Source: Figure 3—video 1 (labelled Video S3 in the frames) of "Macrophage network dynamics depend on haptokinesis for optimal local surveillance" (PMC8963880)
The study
The authors grow macrophages from mouse bone marrow (BMDMs), embed them in 3D matrigel, and test how integrin adhesion and the actin cytoskeleton affect cell shape, movement and uptake of particles and dead cells.

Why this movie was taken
It is part of the chemotaxis tests, in which cells in matrigel are exposed to a gradient of the attractant C5a. Phase-contrast, Incucyte S3, 20x objective, one image every 15 min; no fluorescent marker. Part one: WT, Tln1-/- (no talin-1, needed to activate integrins), Itgb2-/- (no β2 integrins) and Itgb1-/- (no β1 integrins) cells, about 20 h; a lower row animates the cell tracks over the same time. Part two: Control (left) and CK-666 (right; Arp2/3 complex inhibitor, 100 µM in the methods); the frame says 20 hours, the caption 19 h. A red wedge, wide at the top, stands left of the panels in part two, presumably marking the C5a gradient. Title cards separate the material. Scale not stated.

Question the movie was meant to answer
How do the shape, direction and speed of cells in a C5a gradient compare between genotypes, and with and without CK-666?

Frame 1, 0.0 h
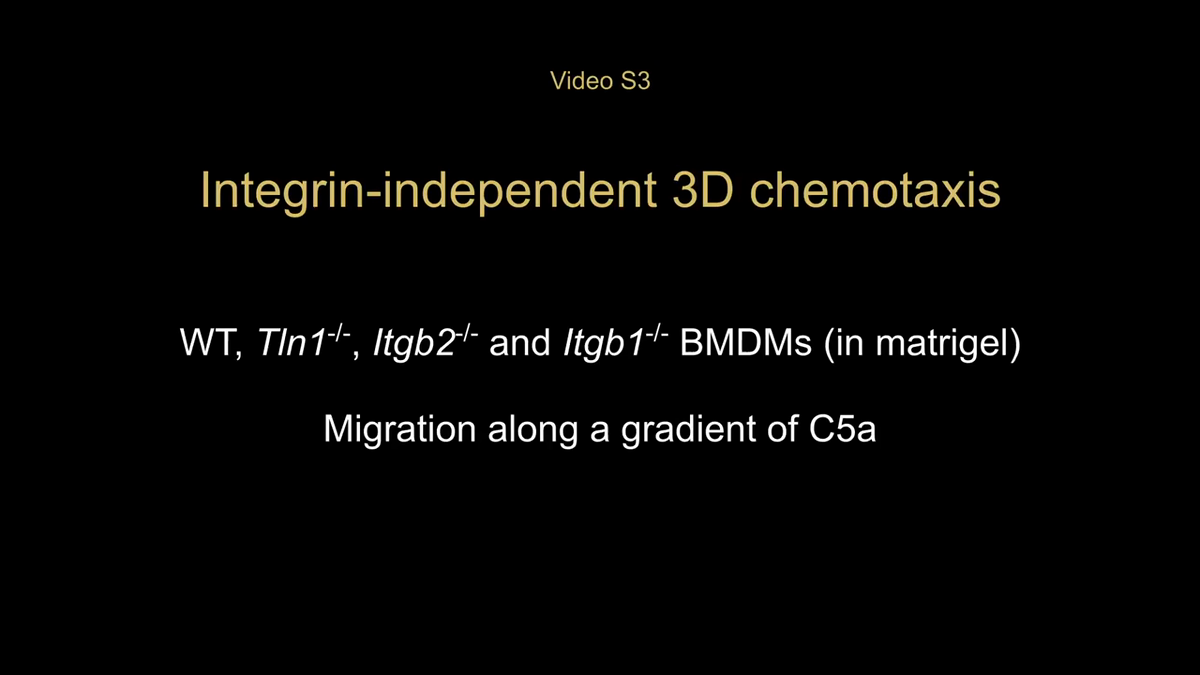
Bone marrow-derived macrophages are about to be tested for how they crawl up a C5a gradient while embedded in matrigel, a gel rich in laminin and collagen IV. From other work, C5a binds the Gi-coupled receptor C5aR1, and stronger signalling on the side facing the source drives actin polymerisation there, much of it through Rac and the Arp2/3 complex, while myosin II contracts and retracts the rear. Integrins can turn this actin flow into traction: talin-1 binds their β tails, activates them and couples them to actin. β1 integrins include the main laminin and collagen receptors, whereas β2 integrins are leukocyte-specific. In a 3D gel, however, a cell pressed on all sides may gain enough grip from friction or from pushing protrusions into matrix gaps, as leukocytes such as dendritic cells can.

The knockouts separate these possibilities. Loss of Itgb1 or Itgb2 removes one integrin family, while loss of Tln1 should disable integrin activation more broadly. If adhesion is essential, Tln1-/- cells should stall or lose direction; if not, they should track C5a like WT cells.

No cells are visible yet: this is a title card, so their starting state is unknown. Its phrase "integrin-independent" is the authors' conclusion, still to be checked against shape, direction and speed.

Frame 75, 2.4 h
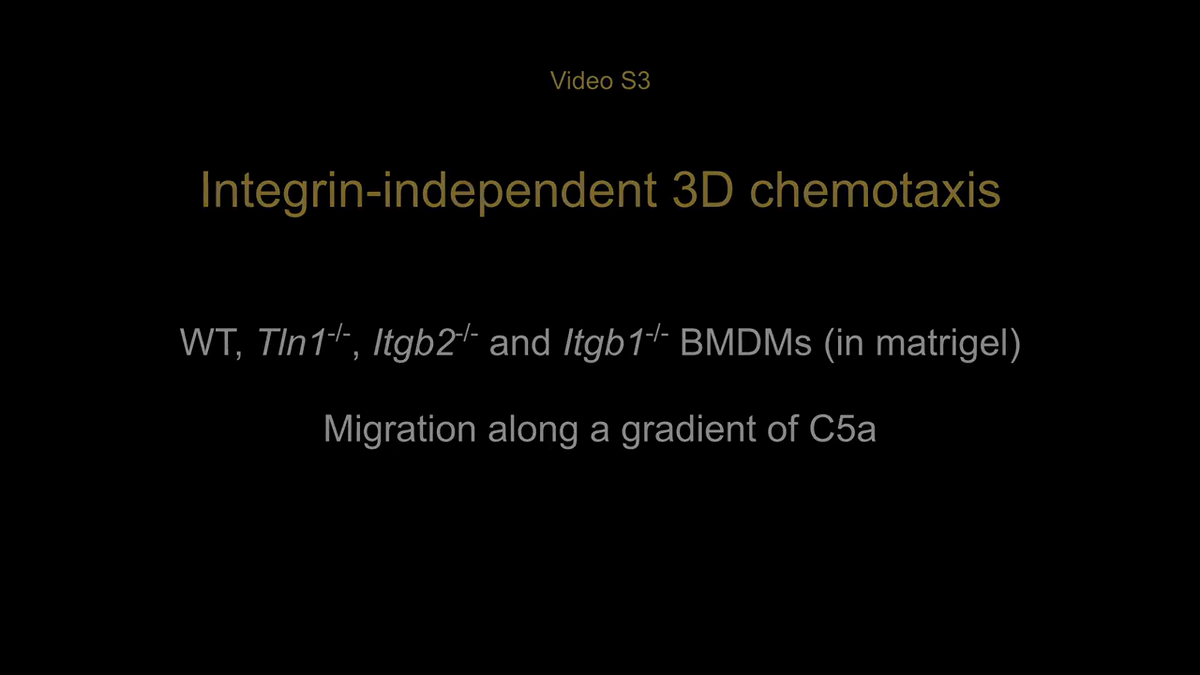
The macrophages have still not come into view: the title card is only fading out, so nothing can yet be said about how any genotype responds to C5a. The 2.4 h label is worked out from the frame number and counts title-card frames, so it should not be read as 2.4 h of migration; the cells' own clock starts when the phase-contrast panels appear.

When they do, the WT cells will set the baseline for shape, speed and direction. Tln1-/- cells are the strictest comparison, because a single-family knockout could be covered by the integrins that remain. Shape and movement should be judged separately: a cell without working adhesions could lose its stretched form and still travel up the gradient if its actin flow finds grip in the matrix.

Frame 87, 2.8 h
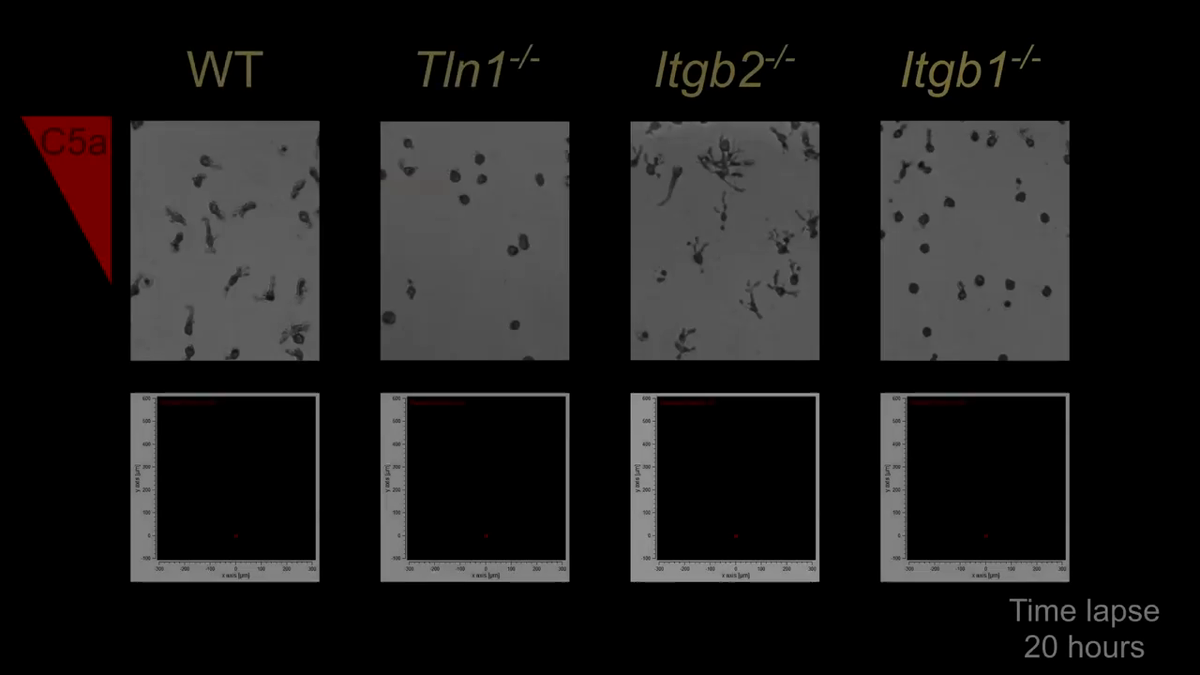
The macrophages are now visible at the start of their own clock, and their shape already depends on genotype. Most WT cells are elongated, with a compact body and one or a few protrusions, and Itgb2-/- cells are at least as stretched, many with several branches. Most Tln1-/- and Itgb1-/- cells are round, with only a few bearing a short extension.

Because Itgb1 loss resembles talin loss and Itgb2 loss does not, β1 integrins probably provide most of the talin-dependent anchorage to laminin and collagen IV that lets protrusions hold and stretch the body. Without that anchorage, cortical tension would tend to round the cell. Slower spreading after embedding or poorer health could also give round cells; sustained movement would argue against the latter.

All tracks are still at their common origin, so migration cannot yet be judged. The labelled wedge places high C5a at the top, so movement toward that end will be the test.

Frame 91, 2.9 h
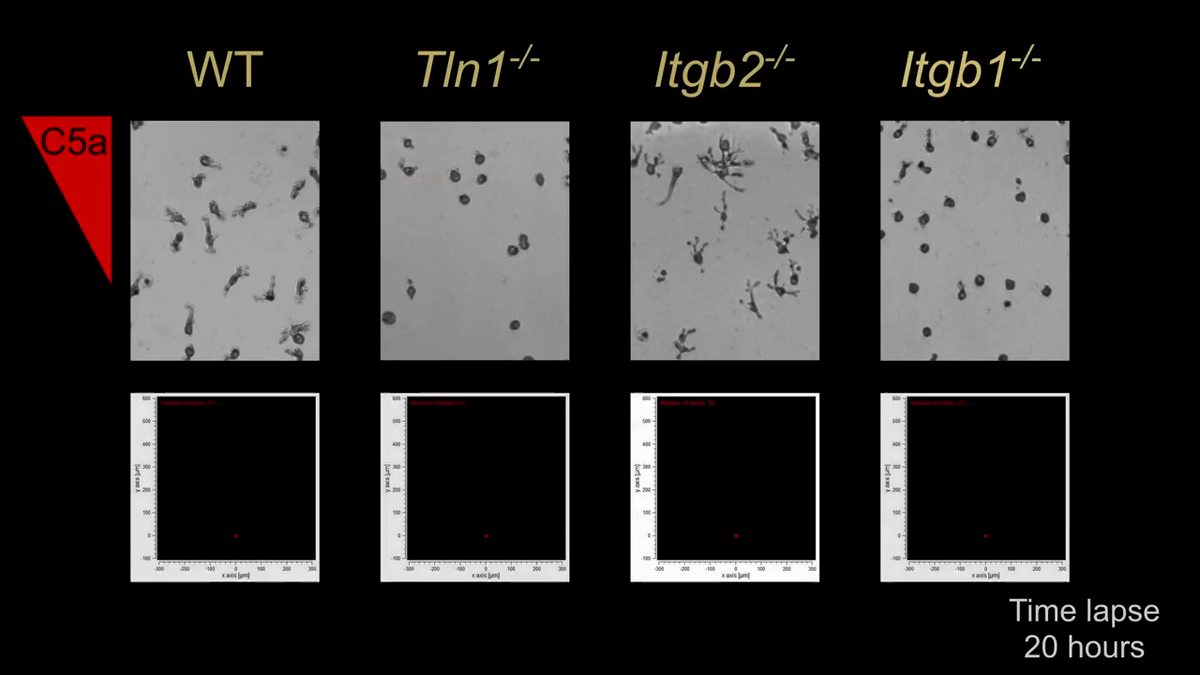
The macrophages have not moved or changed shape: the same cells sit in the same places in all four genotypes and every track is still at its origin. The panels have only faded up to full brightness, so this is still the start of the cells' own clock.

The clearer view supports the earlier reading of shape. WT cells carry broad, frayed protrusions, Itgb2-/- cells are branched, and most Tln1-/- and Itgb1-/- cells are compact and round. A few Tln1-/- cells do bear small extensions, so talin loss has not abolished protrusion; what they probably lack is the anchorage to enlarge and hold one.

WT protrusions point in several directions, some toward high C5a and others sideways or away. The population is therefore not yet uniformly aligned, perhaps because the gradient is still forming or because cells extend several protrusions before one wins. A still image also cannot distinguish a leading protrusion from a trailing tail.

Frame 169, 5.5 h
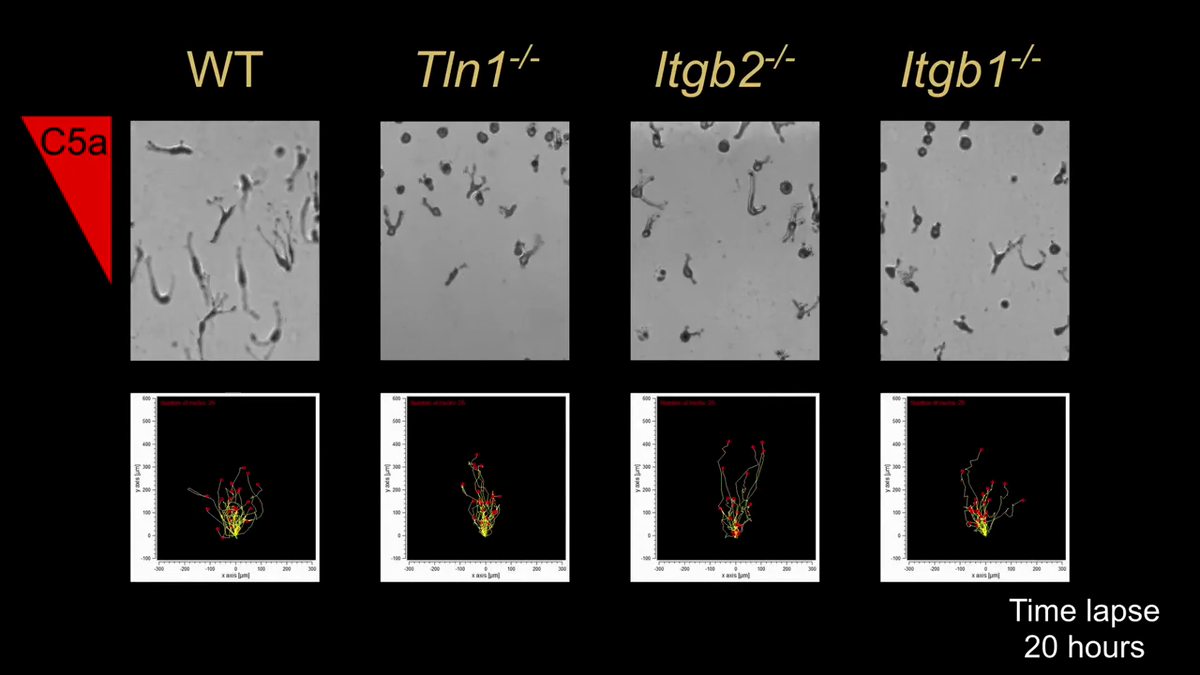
Macrophages of all four genotypes are now migrating up the C5a gradient, so neither talin-1 nor either β-integrin family is strictly required. The stillness at the start was a held first image; only about 7 h of the cells' own time have run. Within the first hour of it, many round Tln1-/- and Itgb1-/- cells push out arms and set off, so their rounding was partly a pre-migratory state. The leading tracks pass 200 µm after about 3-3.5 h in the knockouts but nearly 5 h in WT, and the longest now reach about 300 µm in WT and 350-410 µm in the knockouts. The Tln1-/- fan is narrower than the WT one. Directional sensing therefore survives talin loss; actin flow probably grips the matrix by friction or by wedging protrusions into it.

Shape differs too: WT cells stretch into long bodies with extended processes, many aligned with the gradient, whereas moving Tln1-/- cells are shorter. This fits integrin anchorage lengthening cells without being needed to drive them.

Cells also stop near the high-C5a end. Itgb2-/- cells there drew in their branches and rounded in place within the first hour, and most left only after about 4-5 h. Tln1-/- and Itgb1-/- cells arrive with arms, then round up and wait. Saturated or desensitised receptors, or a locally flat gradient, could explain the pause.

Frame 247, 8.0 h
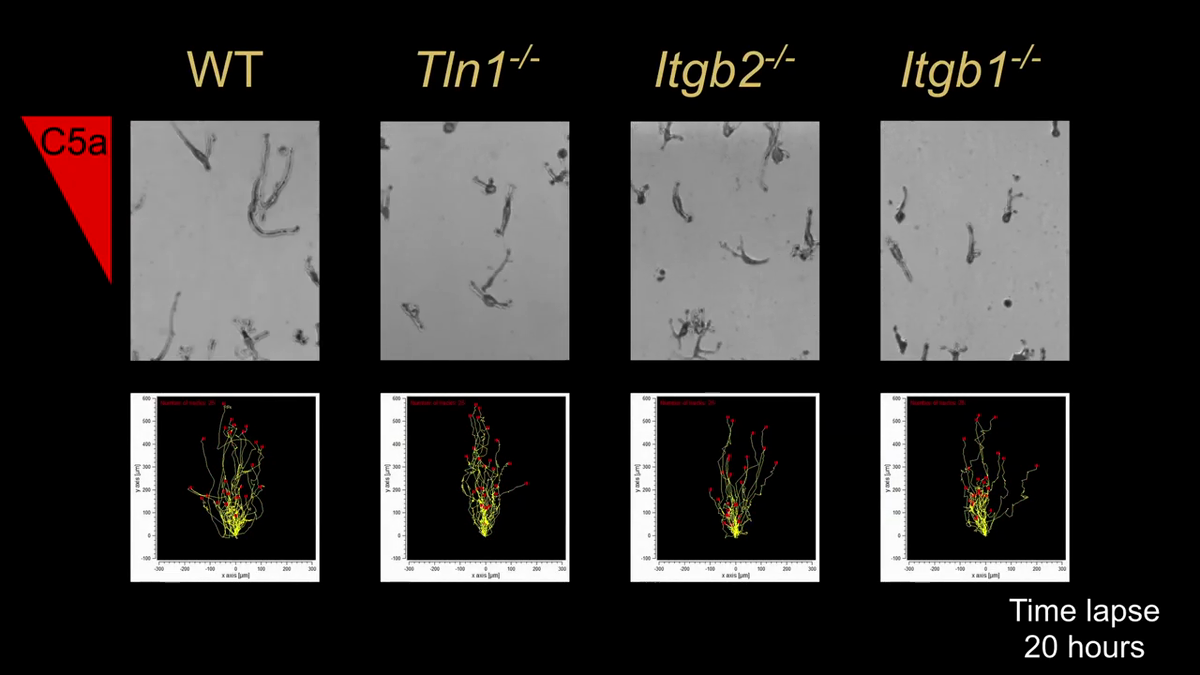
Macrophages of every genotype keep climbing toward C5a, and without talin-1 they go as far as WT. By now, about 16.5 h on the cells' own clock, the longest tracks reach about 570 µm in both WT and Tln1-/- and just over 500 µm in Itgb2-/- and Itgb1-/-. Tln1-/- tracks still hold the narrowest course. The longest tracks gained nearly all of this by 10-13 h, and few of any length are still growing although cells in view move on, so most tracked cells have probably left the field. Maximum reach then partly reflects the room available.

The round knockout cells near the high-C5a end were paused rather than finished. In Tln1-/- they held still for roughly 3-4 h, and one Itgb1-/- cell for about 6 h, before arms regrew and most moved out of view. In other work, mouse bone marrow-derived macrophages take up C5a and sharpen its gradient (PMC13061319), so neighbours or the cells themselves could have restored a usable slope; this movie does not report C5a.

More Tln1-/- cells are now stretched, some with a long process, so integrin anchorage is not required for elongation. WT cells still tend to be longest: of two overlapping neighbours, one holds long arms toward C5a while the other trails a long process sideways.

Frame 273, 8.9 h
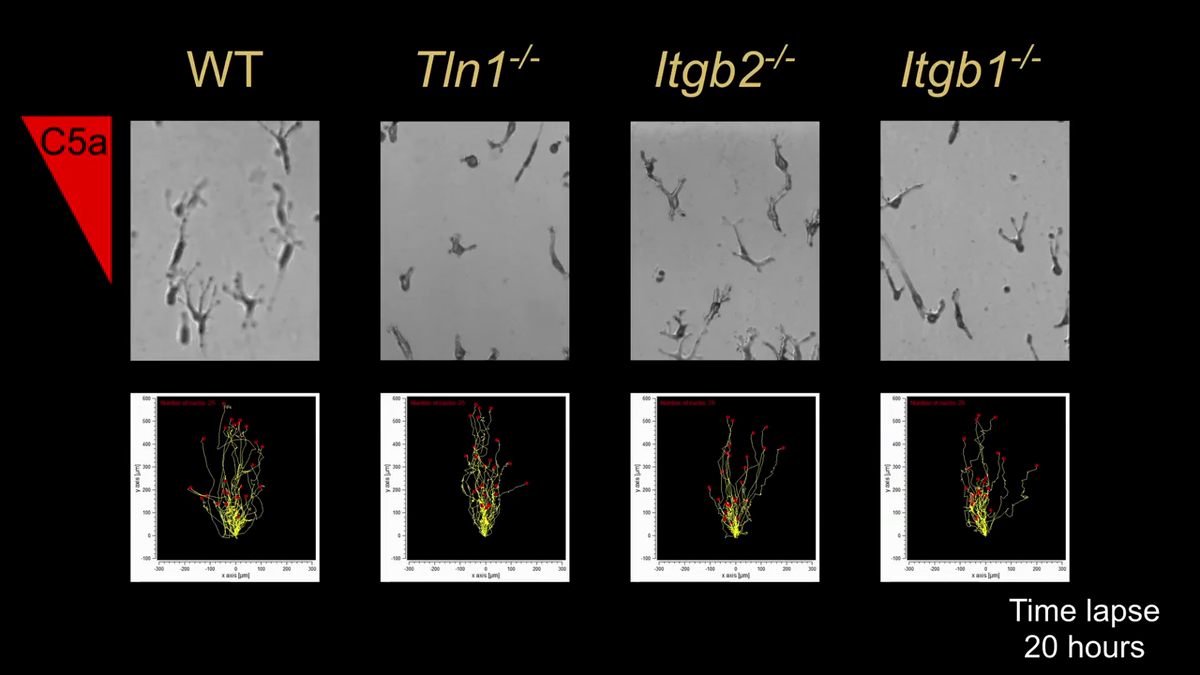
Macrophages choose among competing fronts, and this happens with and without talin-1 or β1 integrins. The two overlapping WT cells come apart as the leader climbs away. The follower then holds three processes, one of them reaching toward C5a; it pulls in the sideways arm and the hooked tail, its body moves along the remaining arm, and the front branches again. More WT cells then appear from the low-C5a side, many with several slim arms fanned up-gradient ahead of the body; a focus shift in this panel may have revealed some of them.

Two touching Tln1-/- cells do much the same: together they spread a fan of arms toward C5a, then separate, and the follower straightens into a very long spindle, as stretched as the longest WT cells. Other Tln1-/- cells stay compact, and one advances while changing from elongated to short and multi-armed. Poor anchorage may make long arms less common, but it does not prevent them. An Itgb1-/- cell also holds a fan of arms and another carries a very long process while hardly advancing, so length does not guarantee travel. Itgb2-/- cells are branched again.

Most tracks barely lengthen although cells in view keep moving, supporting the idea that many tracked cells have left the field.

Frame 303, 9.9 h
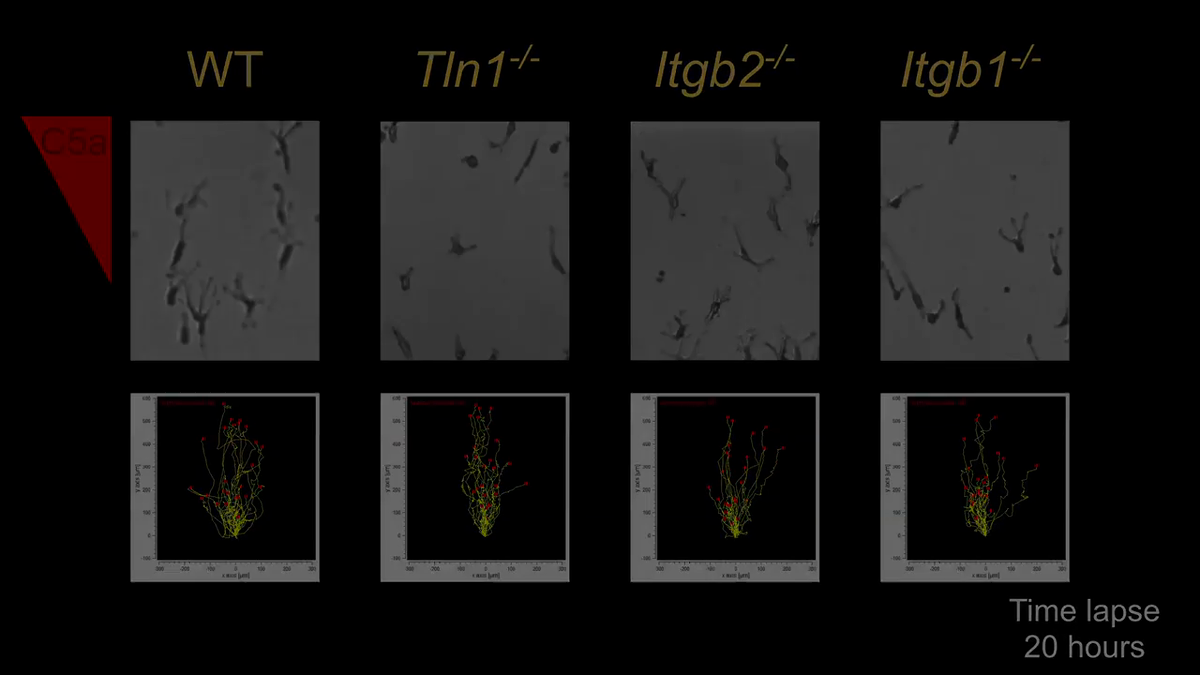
The macrophages did not move or change shape in this interval. The same cells hold the same arms in every genotype and no track lengthens, because the panels are held on their last image and then fade. This stillness is therefore not arrest, and the stated 20 h of migration, rather than the 9.9 h label, is the cells' own time.

The end state supports the main reading: cells lacking talin-1, β2 or β1 integrins all travelled predominantly toward C5a, with the farthest Tln1-/- cells matching WT at about 570 µm. Gradient sensing and propulsion therefore continue without talin-dependent adhesion. Shape separates the genotypes less than it did at the start: some Tln1-/- cells are compact, but others have become as long as WT cells, so adhesion at most favours long arms. Equal reach does not prove equal speed, since cells leaving the field cut tracks short, and the knockouts' leading tracks gained their first 200 µm sooner than WT. Whether branched actin supplies the drive remains untested.

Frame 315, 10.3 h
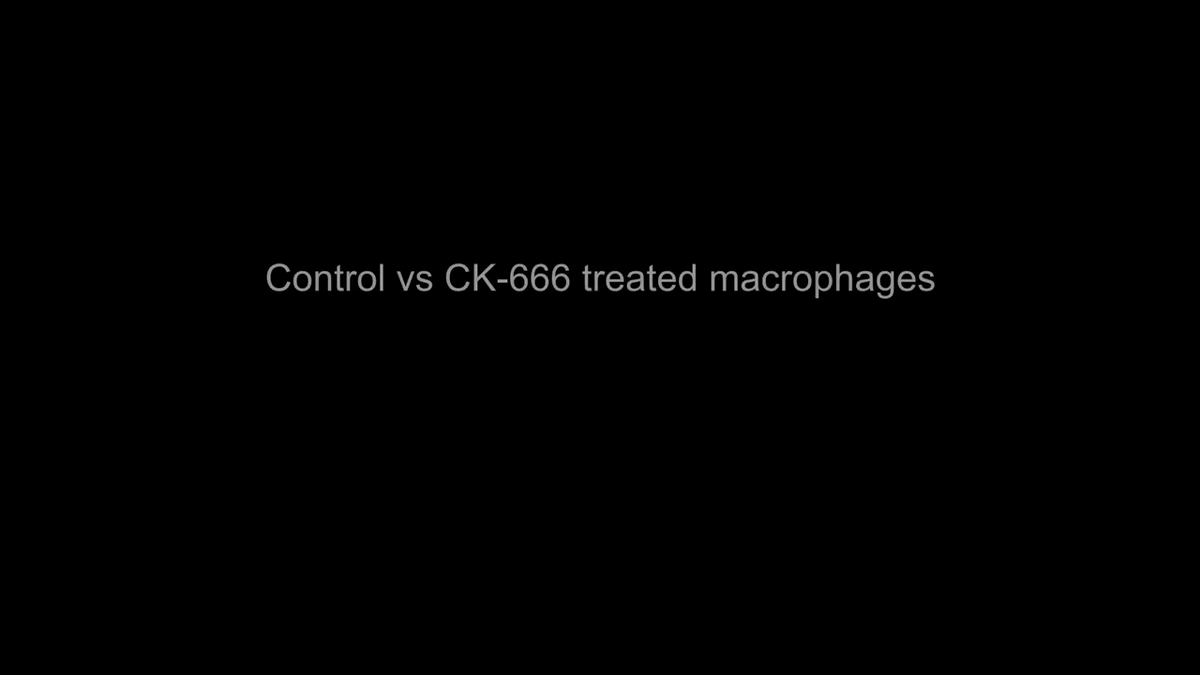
No macrophages are in view: the genotype panels have gone and the title card announces the Arp2/3 test, so nothing yet shows how treated cells respond.

The question now moves from grip to the protrusive engine. CK-666 is used to hold the Arp2/3 complex inactive, blocking new actin branches while formins and Ena/VASP can still extend unbranched filaments. If branched actin builds the broad, frayed fronts and competing arms of part one, effective inhibition should narrow or reduce them, or round cells up. Direction and speed may separate, because C5a receptor signalling lies upstream of Arp2/3. Arp2/3 is reported to be needed for macrophage haptotaxis but not chemotaxis (PMC13076747), so a complete stall is not expected.

The drug's reach is a larger caution. It blocks branching by complexes containing ArpC1A but not ArpC1B, the form that dominates in immune cells, and at 100 µM it left the shape and motility of bone marrow-derived macrophages unchanged (PMC11316031). An unchanged response here would therefore not show that branched actin is dispensable, while off-target effects could complicate any arrest.

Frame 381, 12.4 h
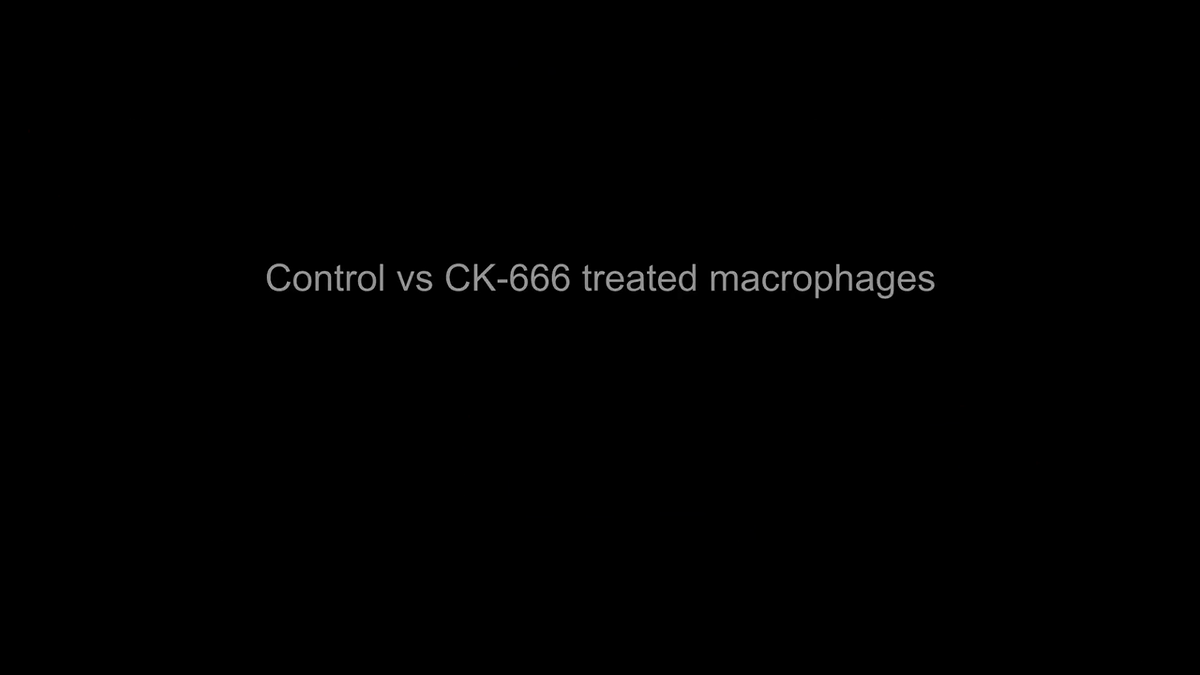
The macrophages are still out of view: only the title card is shown, now fading out, so nothing can yet be said about how Arp2/3 inhibition affects them. The two hours on the label are card time, and the treated cells' own clock starts when the panels appear.

When they do, the control cells must first show that the gradient is working, by climbing toward C5a as the WT cells did. Against that baseline, treated cells that keep their heading but advance slowly would suggest that branched actin supplies drive rather than direction. Cells that wander would suggest that it also helps to stabilise the up-gradient front. Cells that round up and stay still would be harder to read, because lost protrusion and drug toxicity could look alike; continued small shape changes would at least show that they are alive.

